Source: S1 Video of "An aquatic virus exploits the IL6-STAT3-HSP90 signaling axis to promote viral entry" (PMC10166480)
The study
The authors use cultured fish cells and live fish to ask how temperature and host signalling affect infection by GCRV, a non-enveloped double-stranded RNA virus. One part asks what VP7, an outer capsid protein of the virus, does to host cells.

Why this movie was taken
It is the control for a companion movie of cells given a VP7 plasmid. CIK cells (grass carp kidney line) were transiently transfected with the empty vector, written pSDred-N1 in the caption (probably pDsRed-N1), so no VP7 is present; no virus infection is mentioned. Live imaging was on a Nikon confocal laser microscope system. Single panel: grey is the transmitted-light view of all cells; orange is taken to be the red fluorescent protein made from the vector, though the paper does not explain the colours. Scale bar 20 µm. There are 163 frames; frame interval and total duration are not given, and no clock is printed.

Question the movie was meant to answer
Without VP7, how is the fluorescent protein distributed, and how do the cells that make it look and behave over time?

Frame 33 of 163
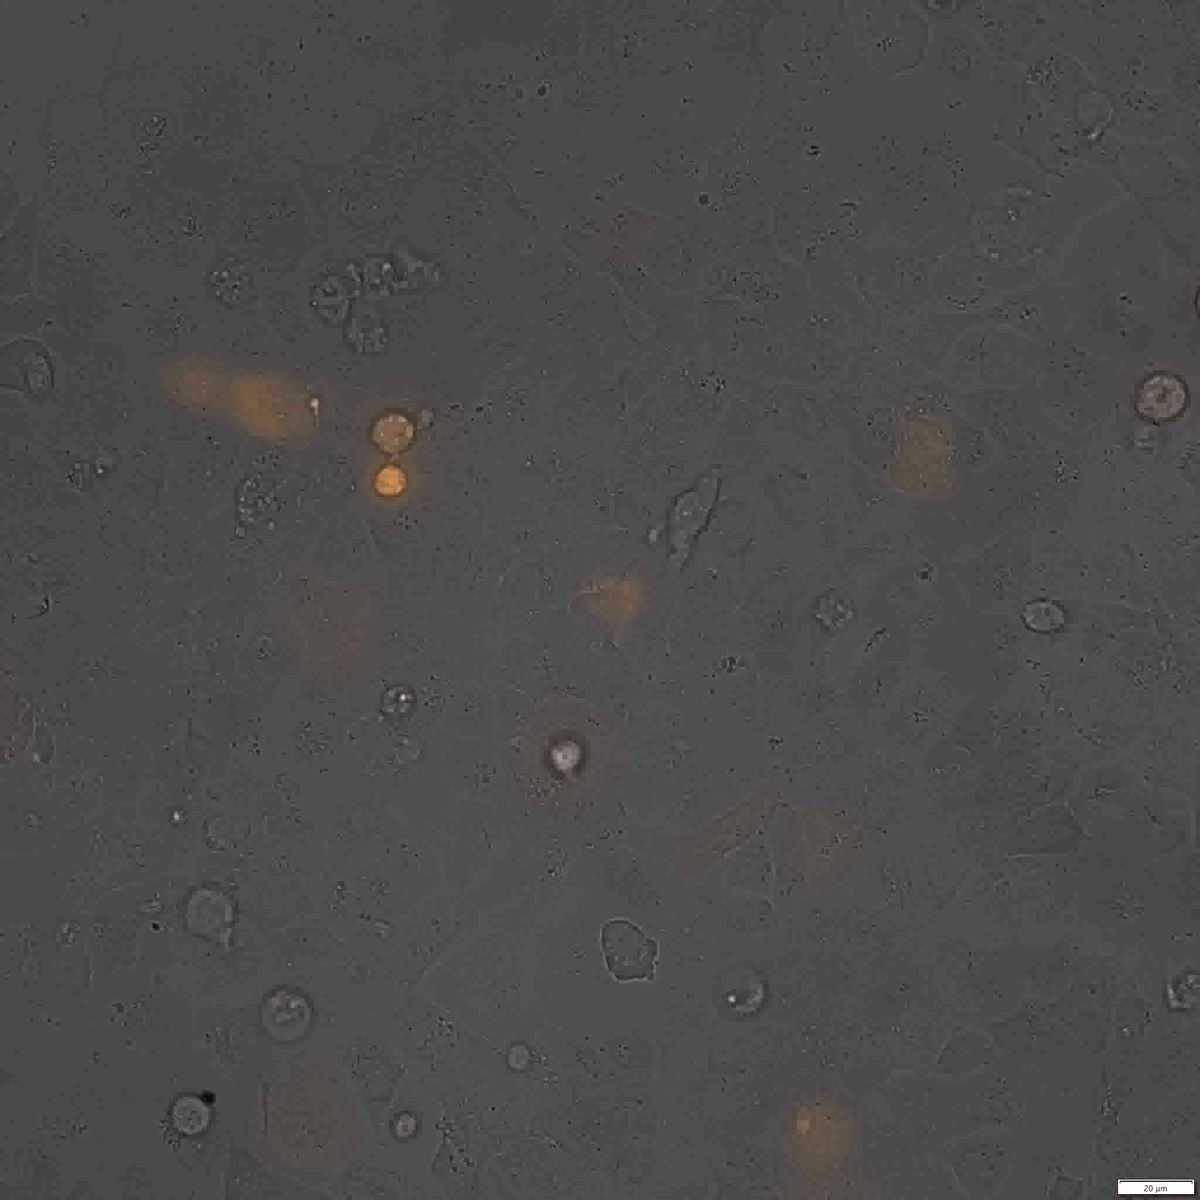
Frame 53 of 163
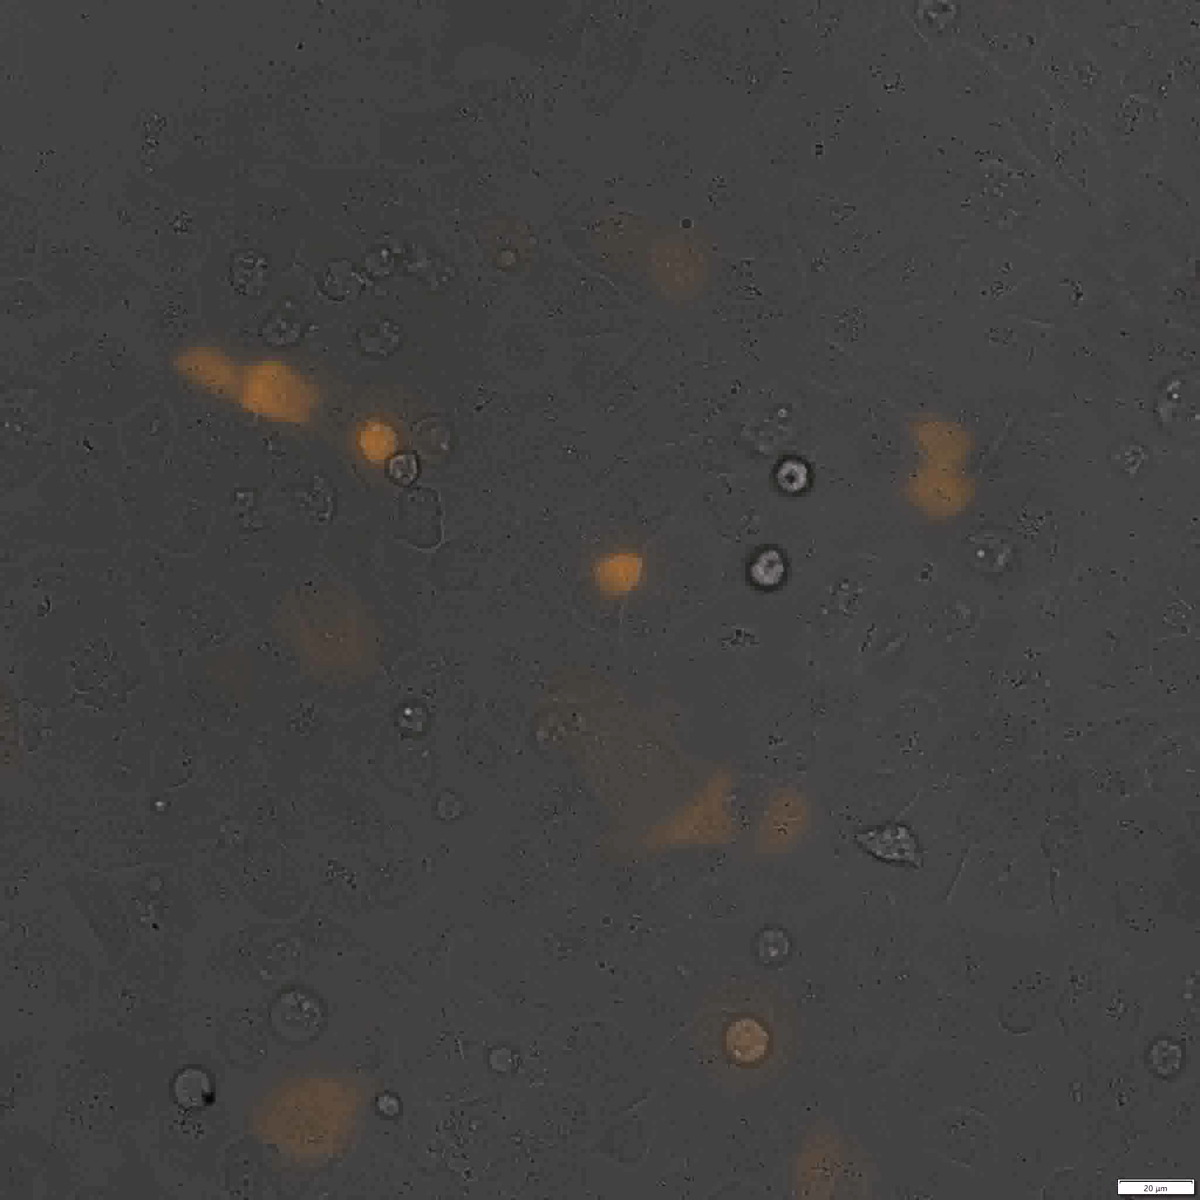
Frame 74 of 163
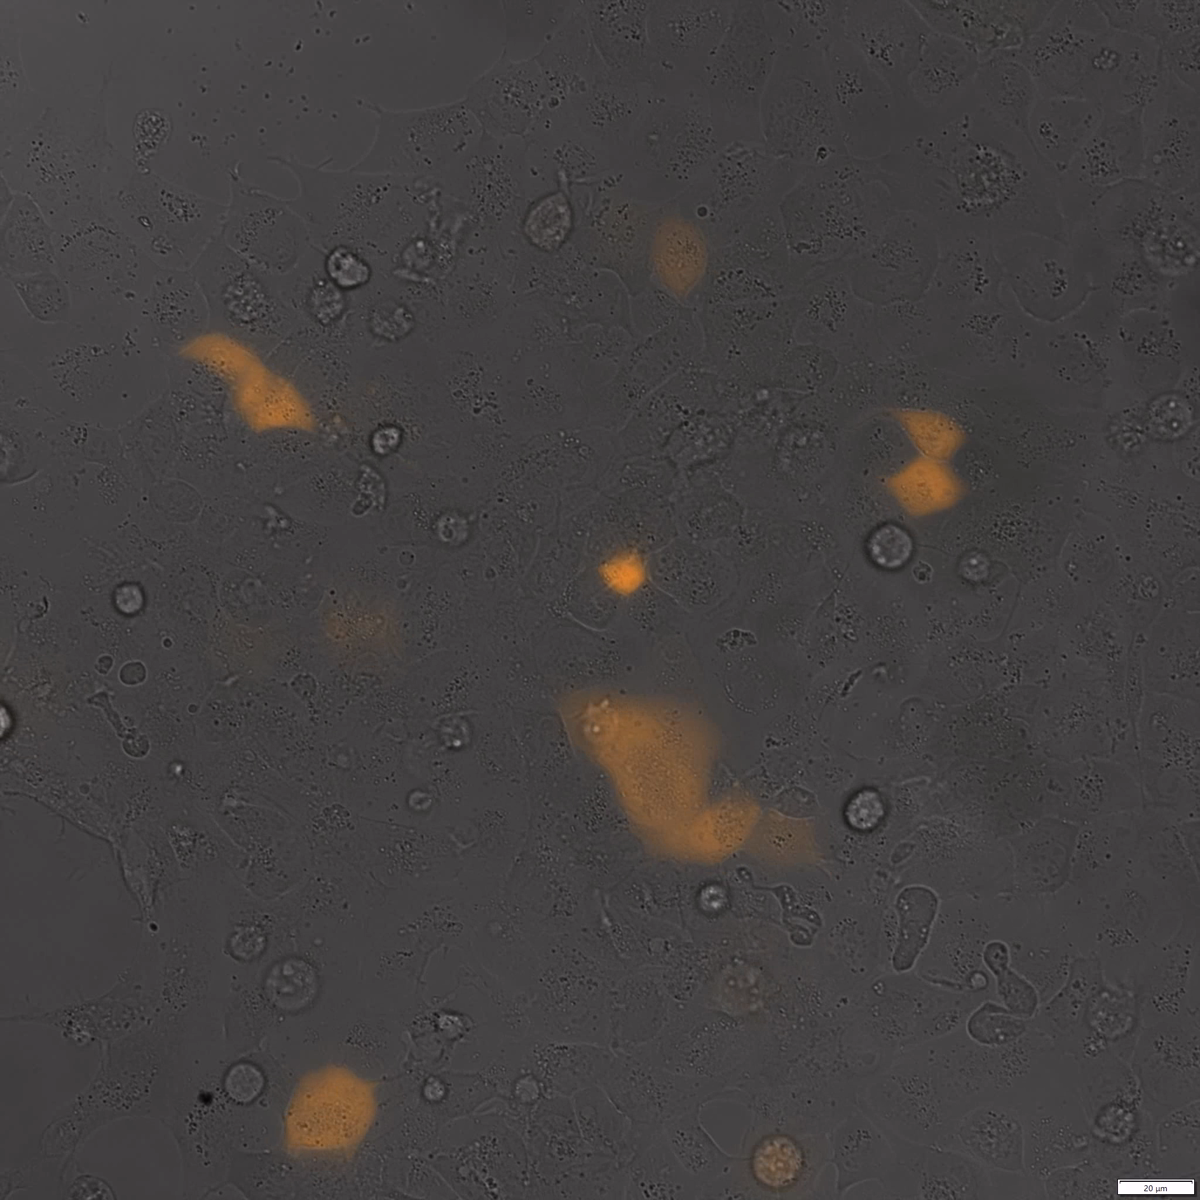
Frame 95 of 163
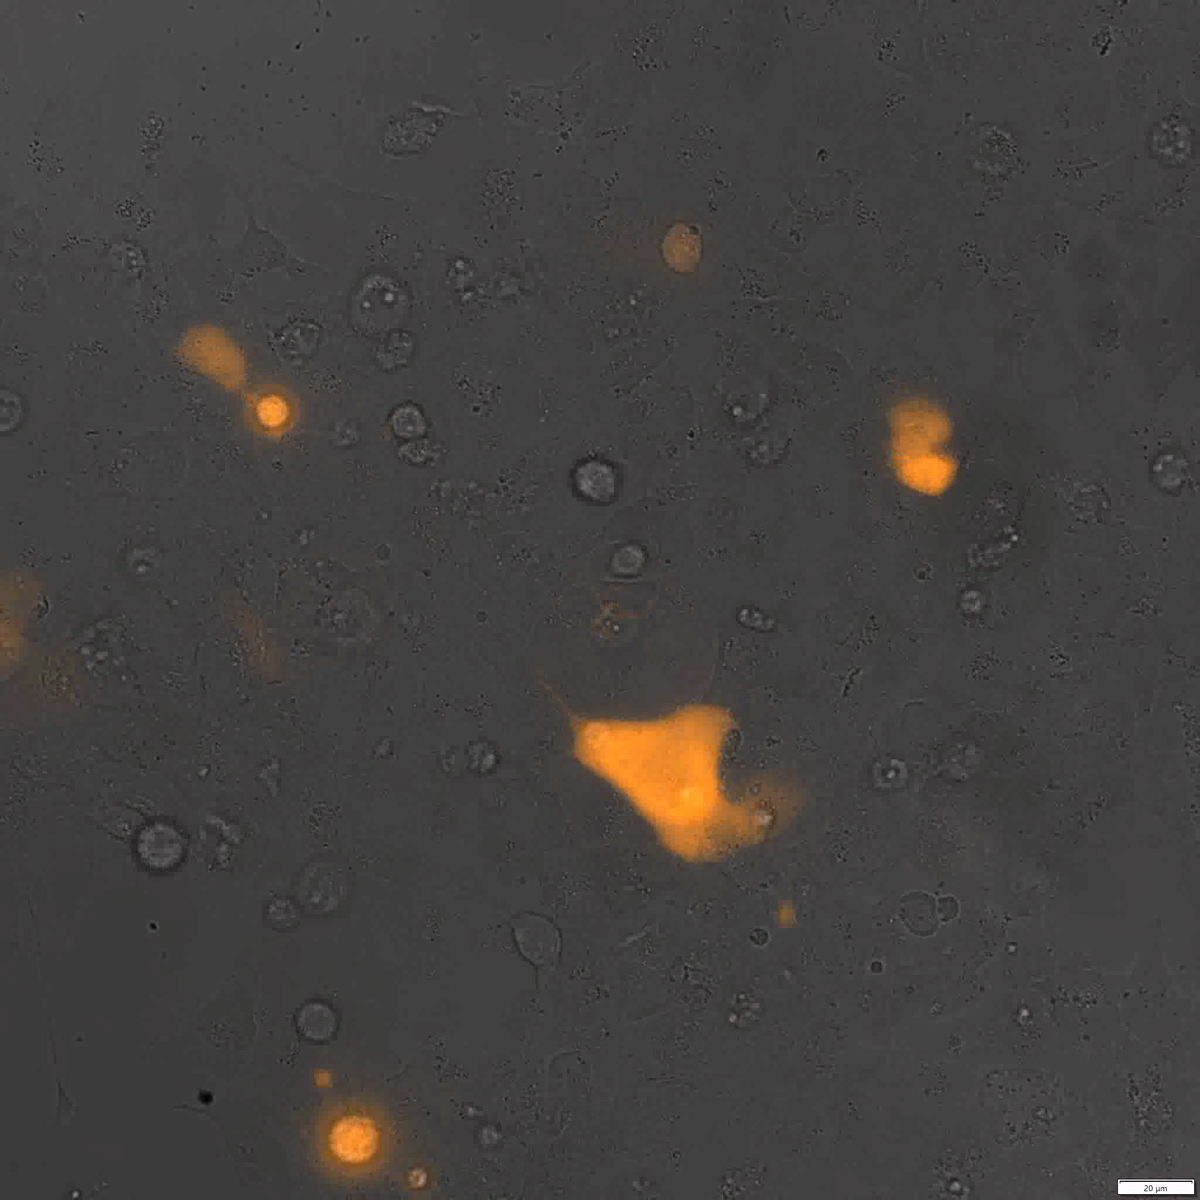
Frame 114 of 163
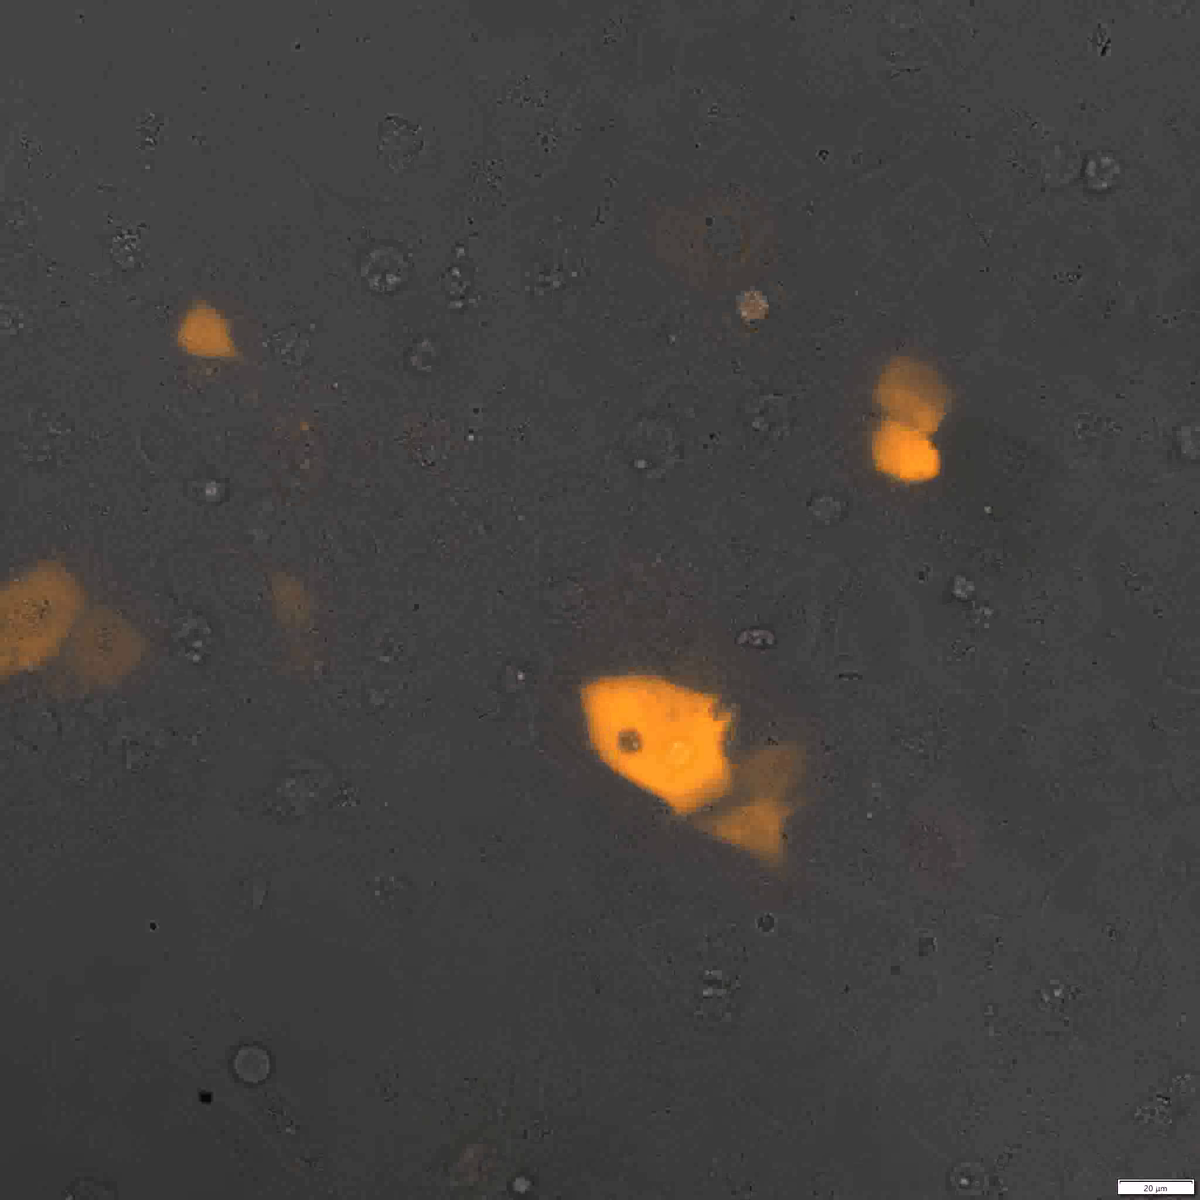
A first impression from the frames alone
Speckled label remains after the diffuse DsRed is lost. Seen: after signal loss, several remnants are not blank but faintly labelled and granular: the third round cell at frame 38, the compact central cell at 93 to 102, and the left pair's ball at 112, where a speckled patch wider than the former ball remains and thins by about 125. Known: DsRed-type proteins are tetrameric, can aggregate and resist lysosomal breakdown; dead cells can also autofluoresce. Inference: rupture may act as an accidental permeabilisation assay, washing out soluble protein and exposing a bound or particulate pool that the diffuse glow had masked. This matters because the control is meant to show a diffuse pattern against clumps with VP7; the control may contain some small aggregates too.

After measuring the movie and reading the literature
Burst cells leave only faint red traces
When four red-labelled control cells burst, nearly all visible red vanished; beside one a tiny red speck already present before the burst lasted about 50 frames, and one granular body near another stayed faintly red for a while, but nothing shows that a hidden bound pool was uncovered.

The decisive test, permeabilising live cells and imaging what stays in the raw red channel, cannot be done here. The available evidence runs partly against the first reader and partly against my own first draft.

Four labelled control cells lose their glow: left, central, bottom and top. One of the four is followed by a discrete lasting red speck, and one by a faintly red granular body. The third round cell at frame 38 is not a post-loss remnant: its signal is flat and it overlies an out-of-focus labelled cell.

Beside the left ball, signal falls between 109 and 114. Most orange patches vanish at 113, when colour coding appears to refresh. The main surviving speck was followed to 163, at about 1.5-2% of the ball's signal to 153 and 1% at 160. Unlabelled textured bodies never exceed 5 units; the speck gives 32-43 at refresh frames. It is a real red object and does not fade by 125.

It was not uncovered by rupture. Its site shows none at 97 or 99, but at 108-109, before the burst, it reads 38 with the ball about 60 px away, against 11-14 for the 95th percentile at equal distance. It may have appeared by 101-104, although glare limits that. A fragment left outside the cell fits best. Later it lies among a flat cell's granules. Whether it was taken up is unknown: my attempt to measure shared movement failed.

The bottom burst speaks partly for the first reader. I had called it empty. At a lower threshold a granular body there reads 7-8.5 at 103-114, above unlabelled bodies at 113-114 (0-0.4), and is gone or below 4 by 133. Its red is smooth, not speckled, and its continuity with the burst cell is not established. Bound protein, incomplete leakage or a resealed ghost would look alike. The top cell leaves no speck by 133. The central cell's speckles carry false pink blocks and are gone by 103.

The paper calls the vector evenly distributed and reports no remnants; Fig 5K omits the left pair. VP7 cells are far more clumped, so these traces do not undermine that contrast. No burst was found in the VP7 movie, but the search also missed the top burst, so that is weak evidence.

Red-protein puncta and lysosomal persistence are known. What remains is one persistent speck of uncertain origin and one faint body. Interest is low.

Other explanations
1. Bound or aggregated DsRed left after washout (first reader): about 20% for at least one remnant. For: faintly red granular body after the bottom burst, above unlabelled bodies; DsRed can aggregate. Against: the left speck predates the burst; red in the bottom body is smooth at clean frames and its link to the burst is unproven. Decisive test, digitonin with raw red channel, cannot be run here. Incomplete leakage or a resealed ghost would look the same.
2. Neighbour's own DsRed-rich lysosome: about 10% for the speck. For: weak red in another granular zone, peak up to 14.4. Against: absent at the site at 97 and 99, though the site is then out of sharp focus.
3. Autofluorescent debris: about 10%. For: granular setting. Against: unlabelled bodies at most 5.0; labelled dying cells could differ from them.
4. Codec residue: under 5% for the speck (DsRed-like hue through inferred refreshes), probable major part of 94-99 and 110-112.
5. Overlap with an out-of-focus labelled cell: about 85% for the third round cell only.
6. Pre-existing aggregates in intact cells: not settled; local texture residuals up to 52 in the flat left-pair cell could be aggregates or cell edge.

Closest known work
Nearest: PMC9674635 (opened, passages): mitochondria-targeted DsRed and mCherry form bright puncta in human amniotic cells (54% of cells for DsRed), shown lysosomal with LysoTracker for mCherry. Same: persistent red granules. Differs: targeted protein, no bursting. Left as new: only a single example beside a burst fish cell, mechanism untested.
PMC5342341 (opened, passages): tetrameric DsRed aggregates in mouse organs; chronic, in tissue.
PMC9385206 (opened, passages): RFP resists lysosomal breakdown and accumulates; possible reason for persistence.
PMC2678115 (opened, passages): 3-5% of DsRed-Express2 fluorescence pellets from bacterial lysate; similar washout idea, other variant and cells.
PMC5712531 (opened, passages): non-professional phagocytes, kidney epithelium listed, engulf dead cells; a possible route, not a test.
PMC6100089 (not opened, abstract opening): GFP fluorescence as a viability measure.

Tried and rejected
- My earlier statement that the bottom burst leaves nothing lasting: withdrawn; a threshold of 10 missed a granular body at 7-8.5.
- My earlier statement that the speck drifts with the granules as a measured fact: withdrawn; registration failed, also on the stage-control patch.
- Texture in the intact left-pair cell: inconclusive.
- Central box after 106: contaminated by the big cell.
- Burst finder: found the left, bottom and central losses but not the top one, so its blank result in VP7 is weak.
- Isolated-speck counts: 0-2 at clean control frames, 3-15 in VP7, but VP7 bodies include whole cells and frames were not matched.
- Literature searches for retained puncta after rupture: no match.

